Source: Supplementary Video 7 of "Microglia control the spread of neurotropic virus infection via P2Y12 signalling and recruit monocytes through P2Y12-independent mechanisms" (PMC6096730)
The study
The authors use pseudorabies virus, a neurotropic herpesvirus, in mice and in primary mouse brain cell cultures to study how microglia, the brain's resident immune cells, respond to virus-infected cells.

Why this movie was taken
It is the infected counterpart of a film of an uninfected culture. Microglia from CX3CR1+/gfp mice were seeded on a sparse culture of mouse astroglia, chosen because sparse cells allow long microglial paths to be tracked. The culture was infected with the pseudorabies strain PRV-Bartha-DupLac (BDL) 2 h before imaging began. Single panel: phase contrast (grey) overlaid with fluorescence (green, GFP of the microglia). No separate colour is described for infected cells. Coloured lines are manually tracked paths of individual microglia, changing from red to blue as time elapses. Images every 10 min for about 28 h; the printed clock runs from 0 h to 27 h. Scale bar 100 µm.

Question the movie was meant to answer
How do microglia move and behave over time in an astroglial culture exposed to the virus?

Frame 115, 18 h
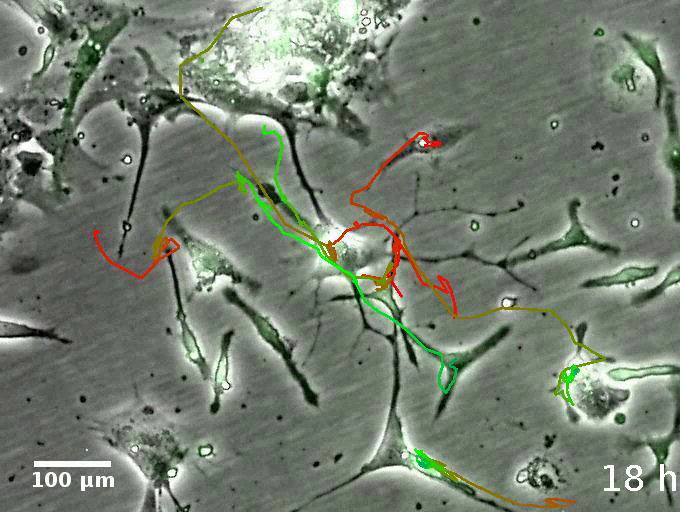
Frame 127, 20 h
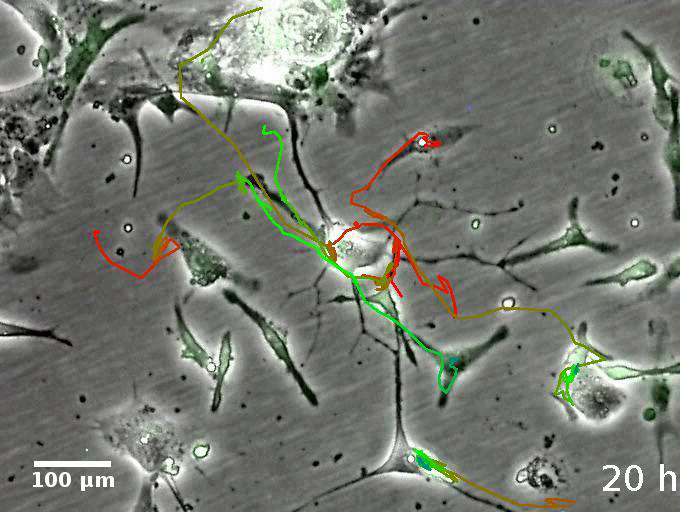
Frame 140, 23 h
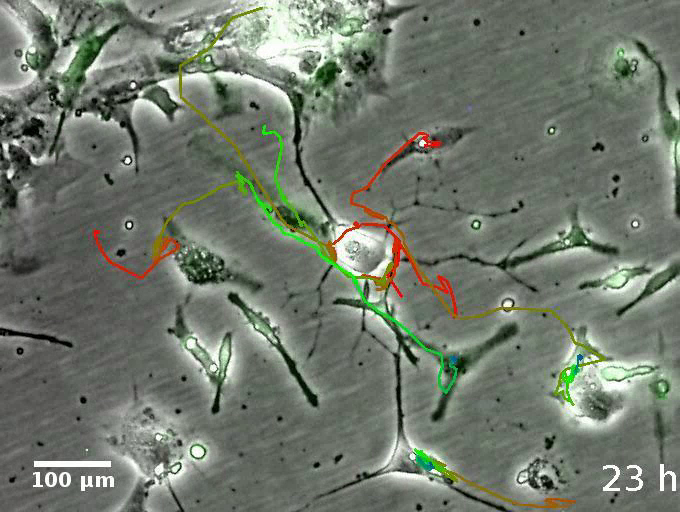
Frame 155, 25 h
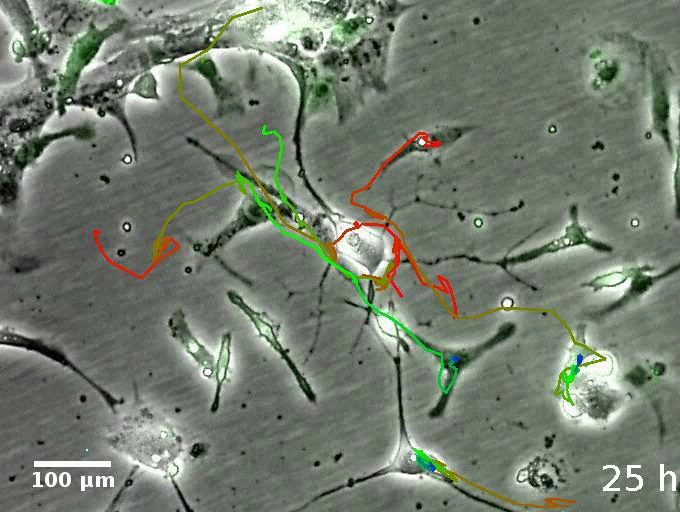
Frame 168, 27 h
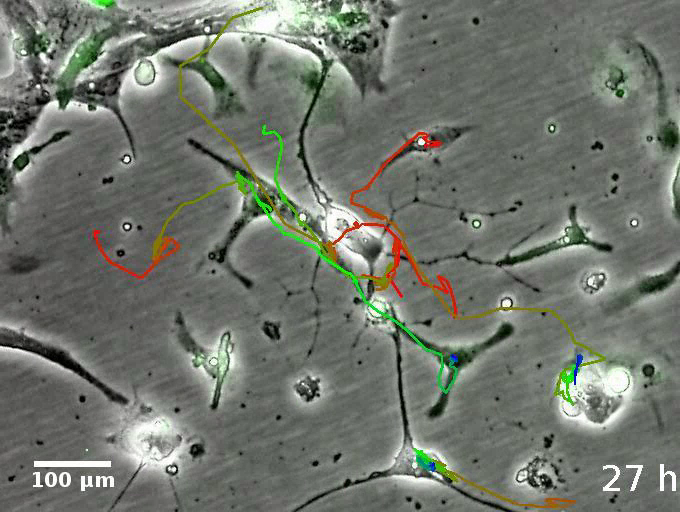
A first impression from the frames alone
Microglia die late with two different morphologies: ballooning and rounding-shrinkage. One cell loses its arm and swells into a clear sphere within about 10 min, with a sharp fall in GFP. Two others round up phase-bright and end as dark granular remnants without GFP. The first looks like lytic swelling; the others look like apoptosis with secondary lysis or another late death. Different forms in one dish could mean different triggers, such as infection, phagocytic load or bystander signals, or one pathway seen at different stages. From other work, herpesviruses manipulate both apoptosis and necroptosis.

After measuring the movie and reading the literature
Dying microglia share one rounding step
Late in one infected culture two brain immune cells rounded up and fell apart within about 10 to 30 minutes, while the cell said to die differently by swelling made the same kind of round shape, did not burst on film, and seemed to lose its green colour only because the picture is saturated white.

What cannot be tested comes first: there is no death dye, no viral reporter and no uninfected film at the same hours, so neither the cause nor the pathway of any death here is known.

Microglia on astroglia exposed to pseudorabies virus were filmed for 28 h. The first reader saw three late deaths of two kinds: one cell ballooning with sudden GFP loss, two rounding and shrinking.

Two deaths are real, among about 15 microglia resolvable at frame 140. The free cell C is elongated at 156, a bright sphere at 157, dented at 158, part green bleb and part granules at 159, and a remnant from 160. The spindle cell B is drawn into a thread at 163-165, bright and round at 166 and granular at 167.

Cell A, on the debris clump, does not show a second death. It pulls in its arm at 140 and is a bright sphere at 141, then stays intact for 4.5 h. A fourth cell, F, missed by the first reader, also retracts at 155 and remains a sphere from 158 to the end. So 4 of 4 cells with a visible entry round up by the same outward step, and 2 of 4 rupture on film.

The sharp GFP fall is an overlay artefact. When phase contrast saturates, green cannot exceed red and blue. A drops from about 40 to 3-8 units on becoming white; C drops to 6 as a sphere and returns to 44 before rupture; a live seeded cell reads 1-5 when round and 47 once spread. In the paper's own panel a round cell at F's apparent place is bright green.

Against this reading: A never respreads, its last fit is the largest (32.6 um, in a 20-33 um scatter), and F is not evident after fixation. Late swelling or death of A and F is possible. A single shared pathway is inference only.

The mock film shows no rupture but stops at frame 143, before the infected ruptures. Video 5 microglia are still present at 40 h.

The passages found do not mention microglial death. Fig. 3b shows B's remnant unlabelled; Suppl. Fig. 4 reports no productive infection and no fall in microglial viability at 24 h. The nearest known result is apoptosis of mouse microglia at 24 h of herpes simplex infection; PRV necroptosis in BV2 cells and death of phagocytic zebrafish microglia are also known.

Conclusion: two late microglial ruptures confirmed; two death types not supported; little is new.

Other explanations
(a) Two real death programmes: for, 2 rupture fast and A, F persist. Against, same entry in 4 of 4, bright not pale A, uninterpretable GFP, no dye. About 15%.
(b) A is a live cell rounded by lost adhesion: for, live seeded spheres look alike and one respreads. Against, no recovery in 4.5 h. About 40% for A alone; overlaps the best explanation.
(c) B and C by primary lysis (necroptosis, pyroptosis): abrupt rupture, and PRV induces necroptosis in BV2 cells; but rounding and detachment come first, which a check links to apoptosis. About 35%, against 45% apoptosis with secondary rupture; untested.
(d) Culture or imaging stress rather than virus: mock stops too early; about 40% as main cause.
(e) B torn by traction: it thins and splits at 163-165 before rounding; about 10%.
(f) Mitotic rounding of A: no division in 4.5 h; under 5%.

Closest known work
PMC1866225 (opened, passages; nearest): HSV-1 kills primary mouse microglia by apoptosis, significant at 24 h and not 8 h, partly via TLR2. Same cell, related virus, similar time; differs in virus, MOI 2, pure culture, no filming.
PMC12520810 (opened, passages): PRV causes ZBP1/RIPK3/MLKL necroptosis in BV2 microglia; differs in strain, cell line, MOI and productive growth.
PMC11524473 (opened, passages): zebrafish microglia die by necroptosis within days of becoming phagocytic, in time-lapse; no virus.
PMC6994697 (opened, passages): time-lapse criteria for rounding apoptosis with later rupture versus adherent swelling lysis, prostate cell lines.
PMC6096730 (source, opened): same film, deaths unremarked.
PMC8978634 (abstract only): HSV-1 gasdermin D pyroptosis in mouse microglia.
What is left as new: only the filmed sequence of 2 ruptures in this PRV mixed culture, cause unknown.

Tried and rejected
GFP loss as a leak readout for A: saturation hides green. Diameter as proof of swelling: fits scatter 20-33 um; the first ring fit was unreliable. Collapse counts as mock comparison: most early hits fall in the seeded-cell spreading phase and the mock is too short. 'Clump-bound persist, free rupture' as a rule: F persists away from the clump, so narrowed. Following D's entry and the tracked cell on top of the clump: both hidden by halo and track; the top cell loses its upper arm at 163-165 and its fate is unclear. F's green excess: contaminated by the track. Mock round cell at 78-82: ambiguous. PRV stain of dead cells: only B is in the crop and nothing is resolved there.

